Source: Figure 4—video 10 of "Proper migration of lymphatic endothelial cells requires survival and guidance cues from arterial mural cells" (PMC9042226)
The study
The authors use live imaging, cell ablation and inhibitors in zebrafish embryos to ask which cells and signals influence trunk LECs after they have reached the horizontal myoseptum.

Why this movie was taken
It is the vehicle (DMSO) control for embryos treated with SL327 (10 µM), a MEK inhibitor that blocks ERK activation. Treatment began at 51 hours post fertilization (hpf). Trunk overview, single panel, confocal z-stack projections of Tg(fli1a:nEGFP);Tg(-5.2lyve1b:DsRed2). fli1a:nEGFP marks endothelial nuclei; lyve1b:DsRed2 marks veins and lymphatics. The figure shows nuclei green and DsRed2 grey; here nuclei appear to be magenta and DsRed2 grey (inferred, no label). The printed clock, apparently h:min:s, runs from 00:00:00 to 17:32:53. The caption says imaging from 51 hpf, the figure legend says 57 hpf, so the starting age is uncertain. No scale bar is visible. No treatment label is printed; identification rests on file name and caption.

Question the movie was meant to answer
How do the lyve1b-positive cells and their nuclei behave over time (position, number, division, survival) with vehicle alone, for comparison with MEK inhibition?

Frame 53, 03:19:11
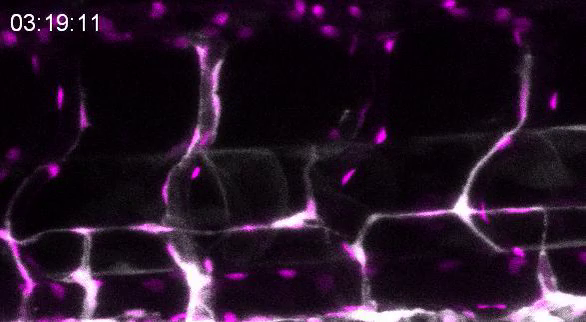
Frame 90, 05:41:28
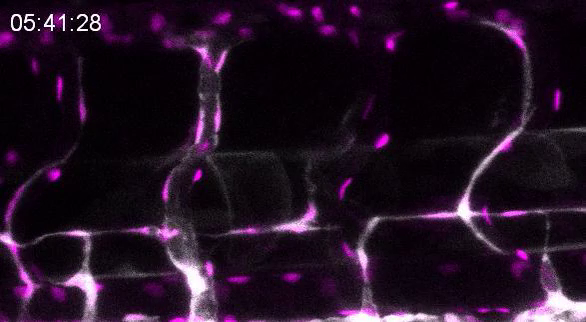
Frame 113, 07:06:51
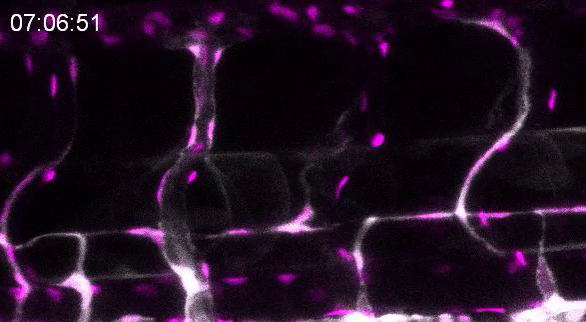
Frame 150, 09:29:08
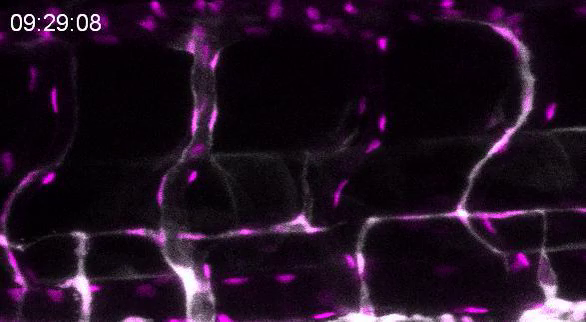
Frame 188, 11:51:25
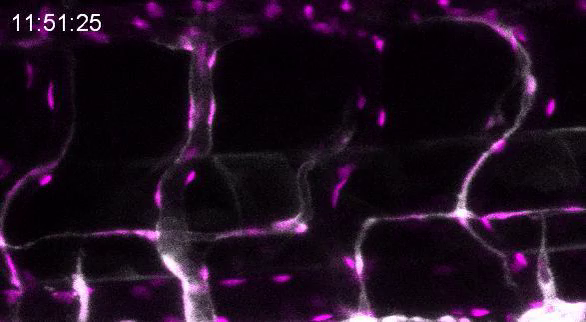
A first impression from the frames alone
The nucleus leaves the stalk junction hours before the stalk is cut. Seen: the junction nucleus stretches along the bridge at 06:09, is beyond it by 07:06, the stalk top becomes irregular and beaded from 09:00, and a gap appears at 10:26. The stalk then tapers to a spike while the thin strand remains. Inference: departure of the cell body could leave a nucleus-free connection that thins and breaks, so detachment would be a consequence of nuclear relay along the strand and not an independent cutting event. One case only; sequence does not prove cause.

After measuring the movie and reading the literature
Nucleus leaves a lymphatic junction before stalk breaks
In one untreated zebrafish, the nucleus at the top of a thin stalk tying a lymphatic strand to the vein moved away about three and a half hours before that stalk broke, but of three neighbouring connections only one showed the same order, so departure of the nucleus is not shown to cause the break.

Whether the departing nucleus causes the break is untested: that needs ablation, mosaic labels and many stalks, and here there is one embryo. What is seen is the order of events.

Young trunk lymphatics start as cells that leave the vein and line up along the horizontal myoseptum. In this DMSO control a thin stalk ties such a strand to the vein. The first reader saw the nucleus at the T-junction leave hours before the stalk broke.

That order is real for this stalk. The file has only about 38 distinct time points, 28 minutes apart. After registration, the nucleus sits at the junction to about 5.7 h, stretches along the left arm at 6.2 h, lies at its far end at 6.6 h and has left by 7.1 h. The stalk becomes irregular at 9.0 h, and its upper part falls from 121 to 39 to 18 between 9.5 and 10.4 h. The lag is 3.3 to 4 h.

Measurement adds a step. Left arm and stalk first form a bright L. The left arm then collapses, 107 to 23 in one time point, just before the stalk gap, while the right arm stays steady. This looks like a long process withdrawing or breaking up. DsRed fragments appear at the far end and the base, and material gathers at the junction, away from the departed nucleus, so its owner is unclear.

Of three other connections in the movie, one has the same order: on the right, a nucleus crosses a junction at 7 to 9 h and that stalk is cut near 12 h. But that stalk had already stood about 4 h with little nuclear signal, and another nucleus lay close by at the cut. Stalk 2 has no nucleus at its corner for 17.5 h and stays intact above. An oblique thread breaks with nuclei at both ends. Departure is thus not sufficient, and not required for every connection.

Stalk detachment itself is seen in 2 of 5 other movies, without nuclear label: Figure 1 video 1 has a stalk that beads and breaks with a bright body still at its junction; Figure 4 video 2 has an already cut, shrinking spike.

The source-paper passages and figures read do not report this. Disconnection of venous sprouts is published, and nuclear migration with narrowing and retraction is described in vein pruning. This is one lymphatic example of a known behaviour, and a modest lead.

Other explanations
1. Independent fragmentation or retraction of the stalk/vein-side cell (about 30%). For: irregular outline from 9.0 h, DsRed puncta at the base and far end of the left arm at 9.5-12.3 h, spike shrinking toward the vein. One stalk in Fig 1 video 1 breaks with strong beading at its base while a bright body stays at the T-junction (no nuclear label). Against: no fragmenting nucleus seen; TUNEL in DMSO LECs was 0% (n = 45), at one fixed time.

2. Coincidence of two common events (about 20%). For: nuclei shuttle along the bridge, so some departure will precede any break; the order fails in 2 of 3 other connections. Against: similar lag of about 3-4 h in two stalks, but n = 2.

3. Artefact: focus loss, drift or bleaching (<5%). Against: neighbouring arm steady when the left arm falls, and the gap persists to the end.

4. Nucleus dimmed or died in place (<5%). Against: caught in transit at two successive time points.

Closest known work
Nearest: PMC8318303 (passages opened). In zebrafish caudal vein pruning, endothelial nuclei migrate, the branch narrows and cytoplasmic extensions retract as nuclei move. Same sequence in kind; differs in blood vessel, lumen and flow. What is left as new here is only one timed example of it in a trunk lymphatic strand, with a second similar stalk.

Others ("opened" means passages around keywords):
- PMC6737902 (opened): secondary sprouts transiently connect to most future arterial ISVs, then disconnect and contribute to lymphatics. Differs: junction with the ISV, earlier stage; no nuclear-exit-to-break interval in the passages read.
- PMC8205915 (opened): PCV sprouts connect to an aISV and then detach to reach the myoseptum. No nuclear order seen.
- PMC4401640 (opened): vessel regression by cell migration and process retraction, with zebrafish nuclear tracking; blood vessels.
- PMC3795766 (opened): detachment after cell rearrangement with some cell death; supports rival 1.
- PMC4401649 (not opened; listed): pruning by cell rearrangement.

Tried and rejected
Focus loss or bleaching as the cause of the gap: neighbouring arm steady. Nucleus hidden or dying at the junction: caught moving in two successive time points. Nuclear absence as sufficient for rupture: rejected by stalk 2 and by the early nucleus-poor phase of the right stalk. Nuclear departure as required for all breaks: opposed by the oblique thread, by eye only. SL327 movie as a test: no scorable vein stalk rupture. Unlabelled-nucleus movies: detachment visible, order not scorable. Magenta minus grey is unreliable at the saturated stalk base, so I do not say which nucleus belongs to the base cell. Automatic right-stalk positions after about 14 h wander off the stalk and were not used.

